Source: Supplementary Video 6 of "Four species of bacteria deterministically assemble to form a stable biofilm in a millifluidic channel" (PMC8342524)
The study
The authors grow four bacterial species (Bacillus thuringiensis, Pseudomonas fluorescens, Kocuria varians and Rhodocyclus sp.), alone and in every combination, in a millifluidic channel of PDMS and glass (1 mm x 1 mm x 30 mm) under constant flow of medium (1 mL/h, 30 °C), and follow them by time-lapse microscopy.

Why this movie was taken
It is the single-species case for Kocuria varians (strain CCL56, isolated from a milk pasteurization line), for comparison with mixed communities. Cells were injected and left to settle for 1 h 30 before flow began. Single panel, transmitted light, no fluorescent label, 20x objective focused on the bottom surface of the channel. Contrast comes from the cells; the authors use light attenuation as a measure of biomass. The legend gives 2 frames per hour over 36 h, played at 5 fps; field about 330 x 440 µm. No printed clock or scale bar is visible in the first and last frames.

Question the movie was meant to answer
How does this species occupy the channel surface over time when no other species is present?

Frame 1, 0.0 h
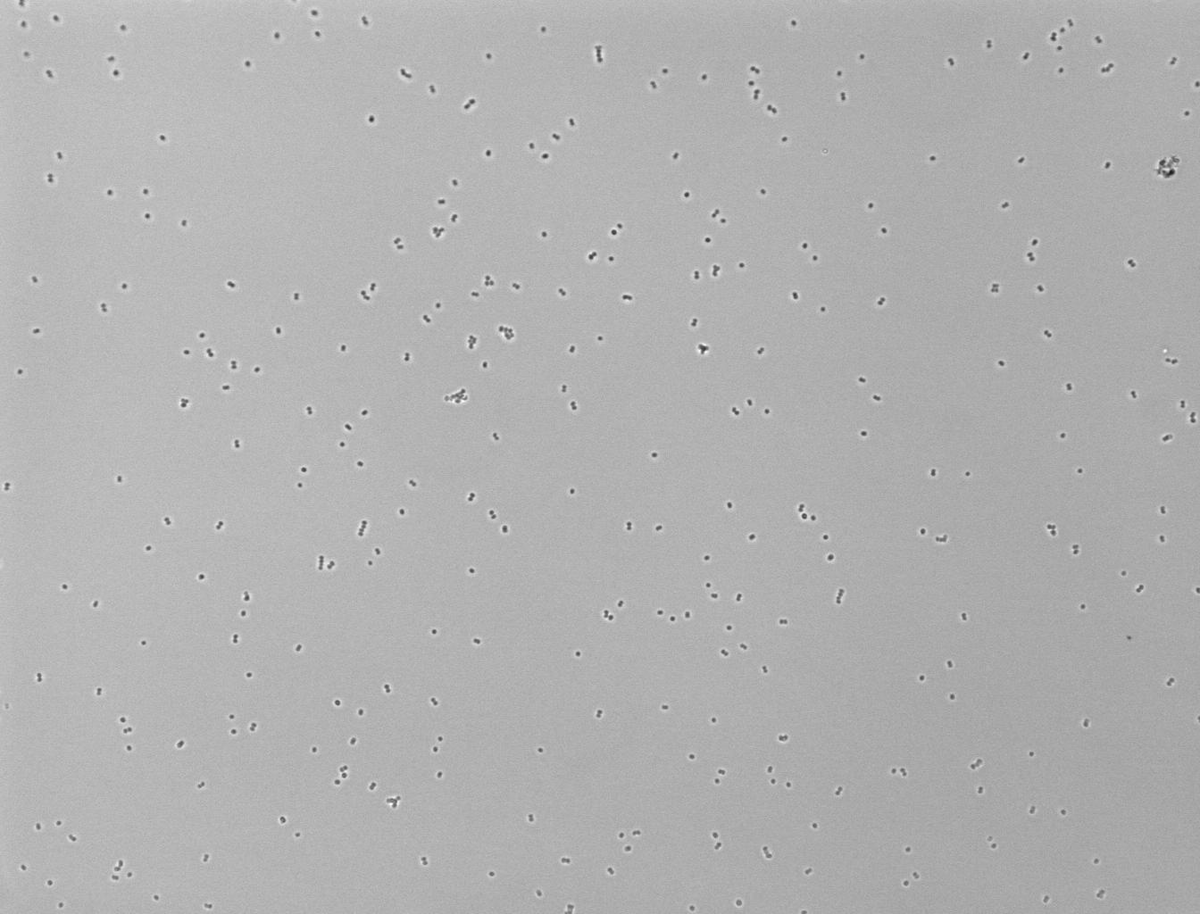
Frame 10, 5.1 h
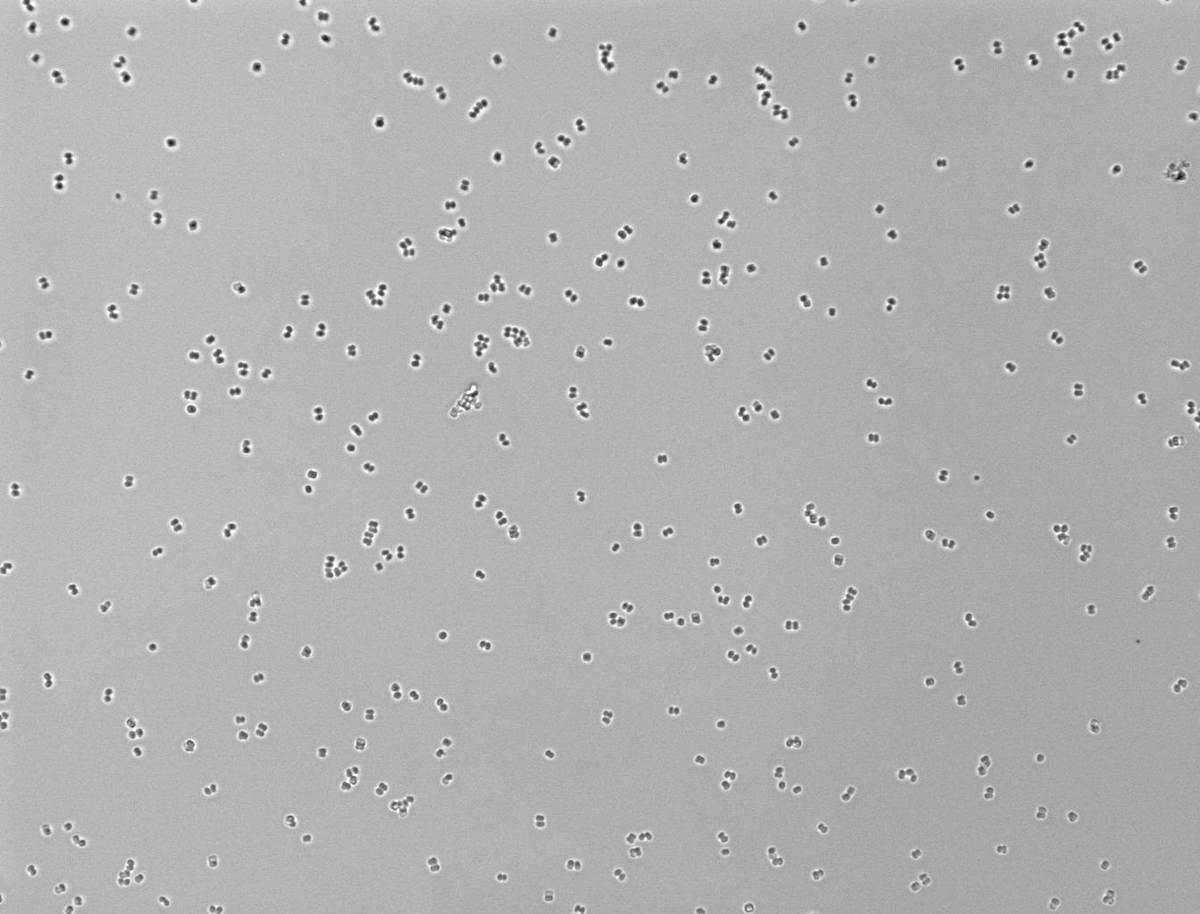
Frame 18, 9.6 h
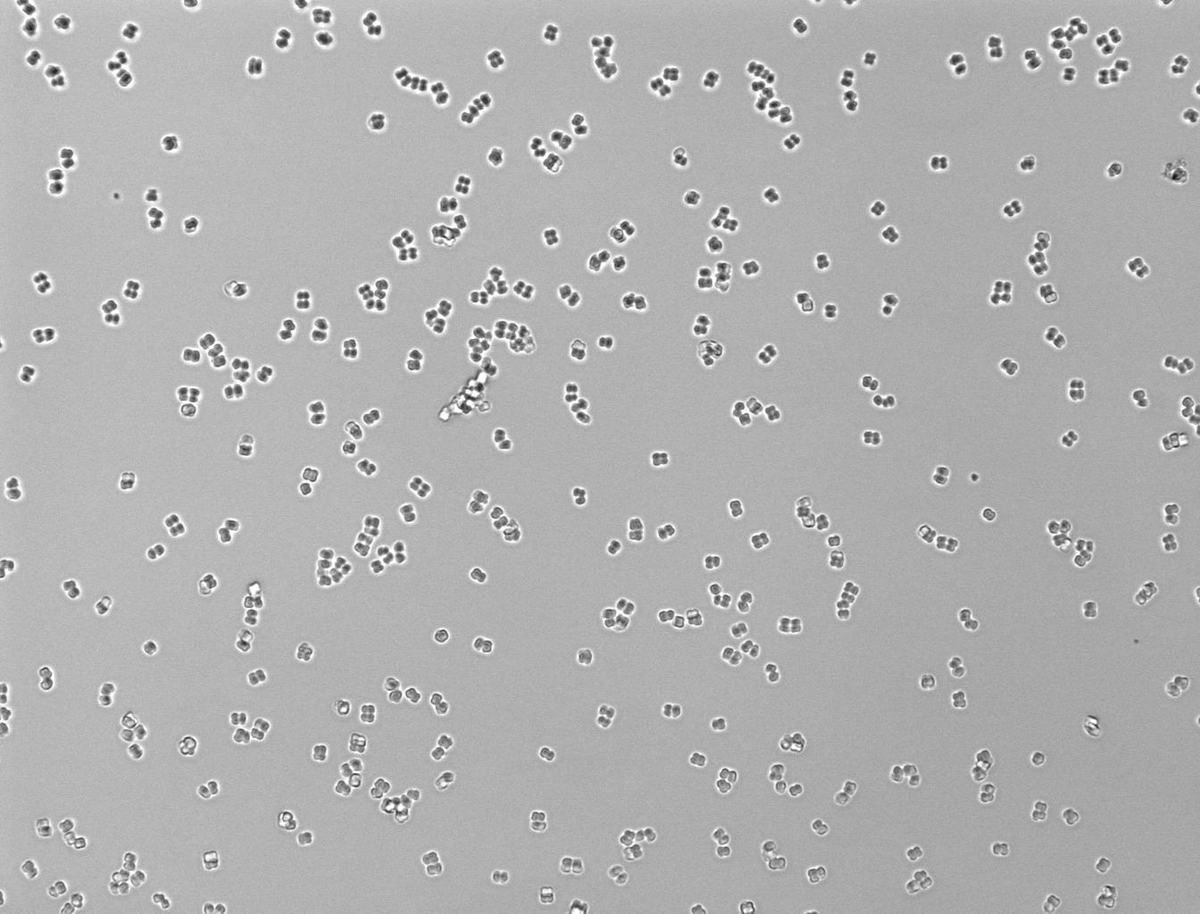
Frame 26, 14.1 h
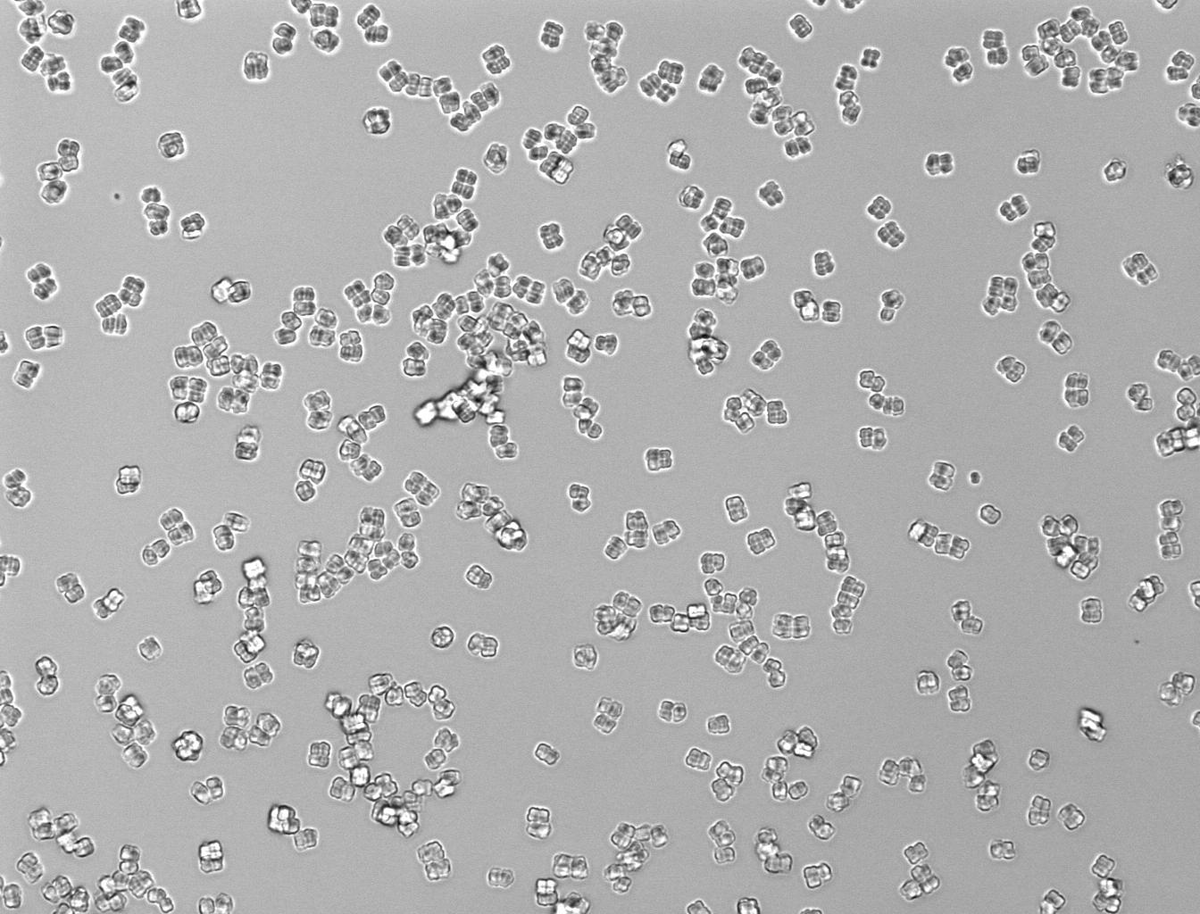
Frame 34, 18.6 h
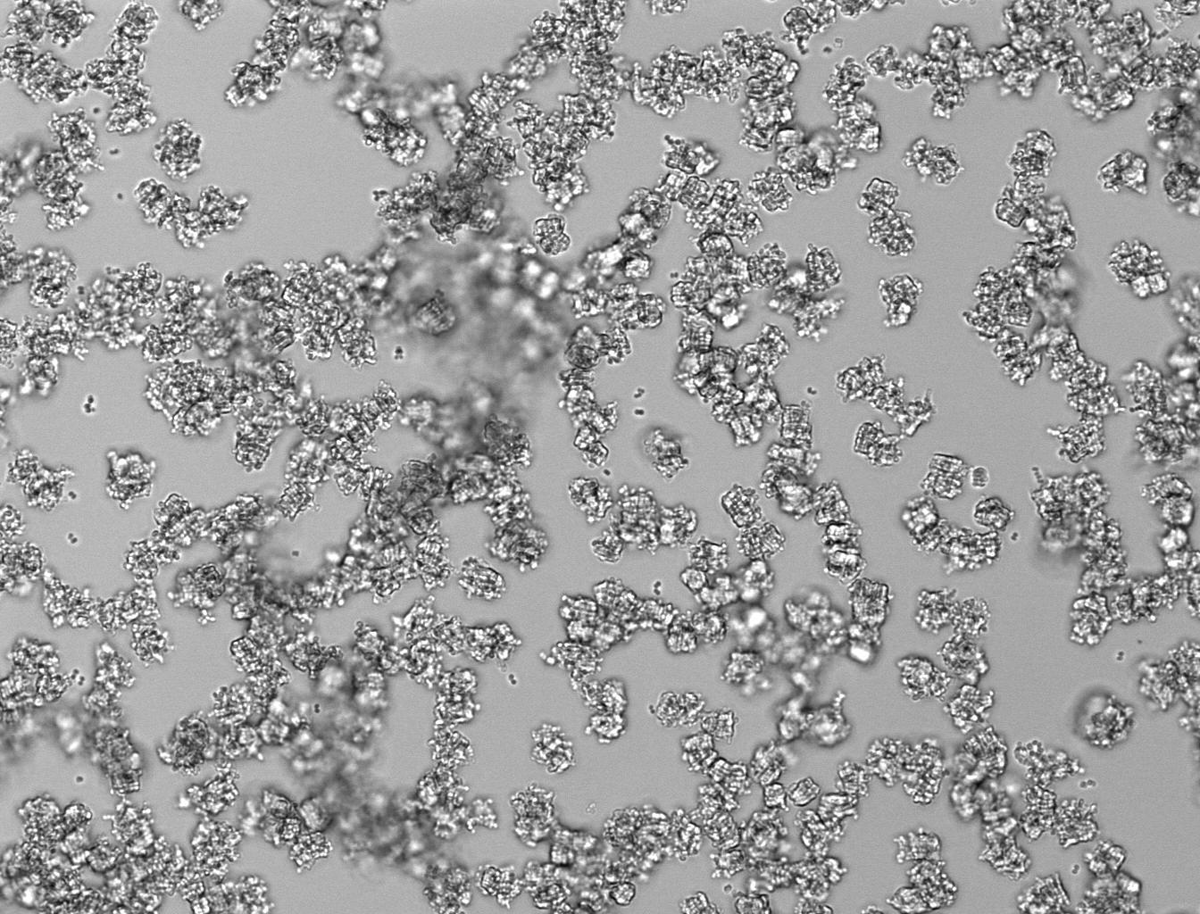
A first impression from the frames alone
Founders become oversized lobes whose seams appear only hours later, then resolve into small cocci. Lobes of the doublets and tetrads grow clearly wider than the founding cocci by 9.6 h. They show internal seams from about 12.9-15.2 h, then resolve into many cocci close to founder size by 17.4-18 h. Cell size therefore seems to rise and fall back within one packet. Two readings fit: septation that keeps pace while wall splitting is delayed for several generations, or real enlargement followed by a burst of reductive divisions. Related cocci are known to form packets by alternating division planes. A long delay before splitting, followed by mass release, is less ordinary and would make lobe counts badly underestimate growth.

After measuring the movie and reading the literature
Cube-shaped bacterial packets crumble into ordinary-sized cells
Attached Kocuria cells grow into tight cube-shaped packets that a low-power lens shows as a few fat lobes, and at about 14-16 hours most packets crumble into separate cells of nearly the starting size.

A coccus that divides in alternating planes without parting from its sisters builds a cube. The question was whether the fat lobes in this movie are such cubes or swollen cells. The test that would settle it, staining septa and DNA, cannot be done on a transmitted-light movie.

The size course is real. In 431 tracks the lobe's narrow width rises from 1.39 to 1.90 µm over frames 4-14, while two of two inert particles keep constant width, so focus is not the cause. Median lobe span reaches 4.9 µm at frame 28. After crumbling, cells are again about 1.4-1.55 µm wide.

The seams emerge gradually. They are scored in 10% of 314 lobes at frame 16, 16% of 313 at frame 18, 55% of 259 at frame 24 and 69% of 137 at frame 28. A majority shows them only from frame 24, so the first reader's frame is fair as a general statement, although a minority is earlier and visible by eye. The hours need correction: time is (frame-1)/2 h, so frame 24 is 11.5 h. Median seam spacing stays near 2.3 µm while lobes enlarge.

Growth shows no pause: area^1.5 of 114 groups doubles about every 2.2 h and rises 43-fold. At constant cell size, an assumption, this gives some 40-90 cells, near the authors' 'around a hundred'. Steady division inside cohesive packets is the simplest account. Whether joined walls or a matrix holds the packets, and what ends cohesion, is untested.

Several measurements also fit some swelling. Narrow width grows 37%, and the pitch between bodies rises from 1.8 to 2.6 µm by frame 14, then drops to 2.2-2.3 µm. Modest enlargement within packets is therefore quite possible; giant cells with one late burst of division are unlikely, since most lobes have seams before crumbling.

Crumbling begins as small cocci protrude around frames 28-33. Tests against size and position disagreed between two markers and are not used.

The paper already reports cubic clusters, exponential growth, about a hundred cells and bursting into single cells, and shows them in Fig. 8c. Only seam timing and widths are added here. Growth without separation is known in Deinococcus, and packet break-up in Geodermatophilus.

One lead remains. In two areas viewed, cells landing after the burst stay loose over 5.5 h. Founders were also mostly single or paired bodies for a similar time, so this is weak evidence for a changed habit.

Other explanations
1. Giant cells, then a burst of reductive division at 15-17 h: about 8%. For: lobes widen, late cocci are small, body pitch rises then falls. Against: seams in 10-16% of lobes by 7.5-8.5 h and 55% by 11.5 h, before crumbling.
2. Modest true enlargement (up to about 1.3-1.4x in width) after inoculation, reversed later, within packet growth: about 50%, compatible with the main explanation. For: widths rise while 2 of 2 inert particles do not. Against: lobes that divided in two planes also widen if seams are unresolved.
3. Separated small cocci from the start, blurred and glued by matrix: about 25%; would refute delayed splitting. For: no chemistry is available. Against: straight-edged cubes with grid seams, whereas loose cocci are resolved by the same optics after crumbling.
4. Seams are diffraction fringes of a transparent cube: under 10% as a full account. No optical model was run. Against: bars subdivide lobes progressively and end in discrete cocci.
5. Focus or time-base artefact: growth no; the stated hours yes.

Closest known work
PMC8342524 (source, opened; nearest): same clusters, exponential growth and bursting into single cells. Left as new: only seam timing and width measurements, which are detail.
PMC2714317 (opened in passages), Deinococcus radiodurans: cites salt-induced 8/16/32-cell units that grow without separation; multimers in full medium, single cells in dilute medium. Differs: cultures, no time-lapse.
PMC6707255 (opened in passages), D. radiodurans: alternating perpendicular planes, short-lived tetrads; in stationary phase tetrads no longer separate. Differs: no large cubes or mass release.
PMC3035280 (opened in passages), Geodermatophilus: thallus of cuboid cells breaks up into coccoid cells and zoospores. Differs: another genus, differentiation.
PMC7679415 (opened in passages): Staphylococcus autolysin mutants stay in clusters, a mechanism analogue only.
PMC8650569 (opened in passages): same strain in mixed biofilm; no packets in those passages.

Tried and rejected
Crumbling time against size and position: by frame correlation, larger groups change earlier (rho -0.56) with an X trend (0.47) and no Y trend (-0.10); by texture, rho is -0.20 for size, 0.14 for X and -0.27 for Y, and that marker often fires before visible crumbling (10th and 25th percentiles at frame 22.5). No claim about a size threshold or wave is made.
First late-cell widths mixed cells with cluster edges and gave 1.9-2.0 µm; replaced by checks. A check's late samples are small (n=6-22), contain pairs and a few non-cells, and give 1.38-1.71 µm.
My first draft said seams were simply not late; the per-lobe counts allow this only for a minority, so it is narrowed.
Registration jitter was corrected. Frames after 65 are almost black.

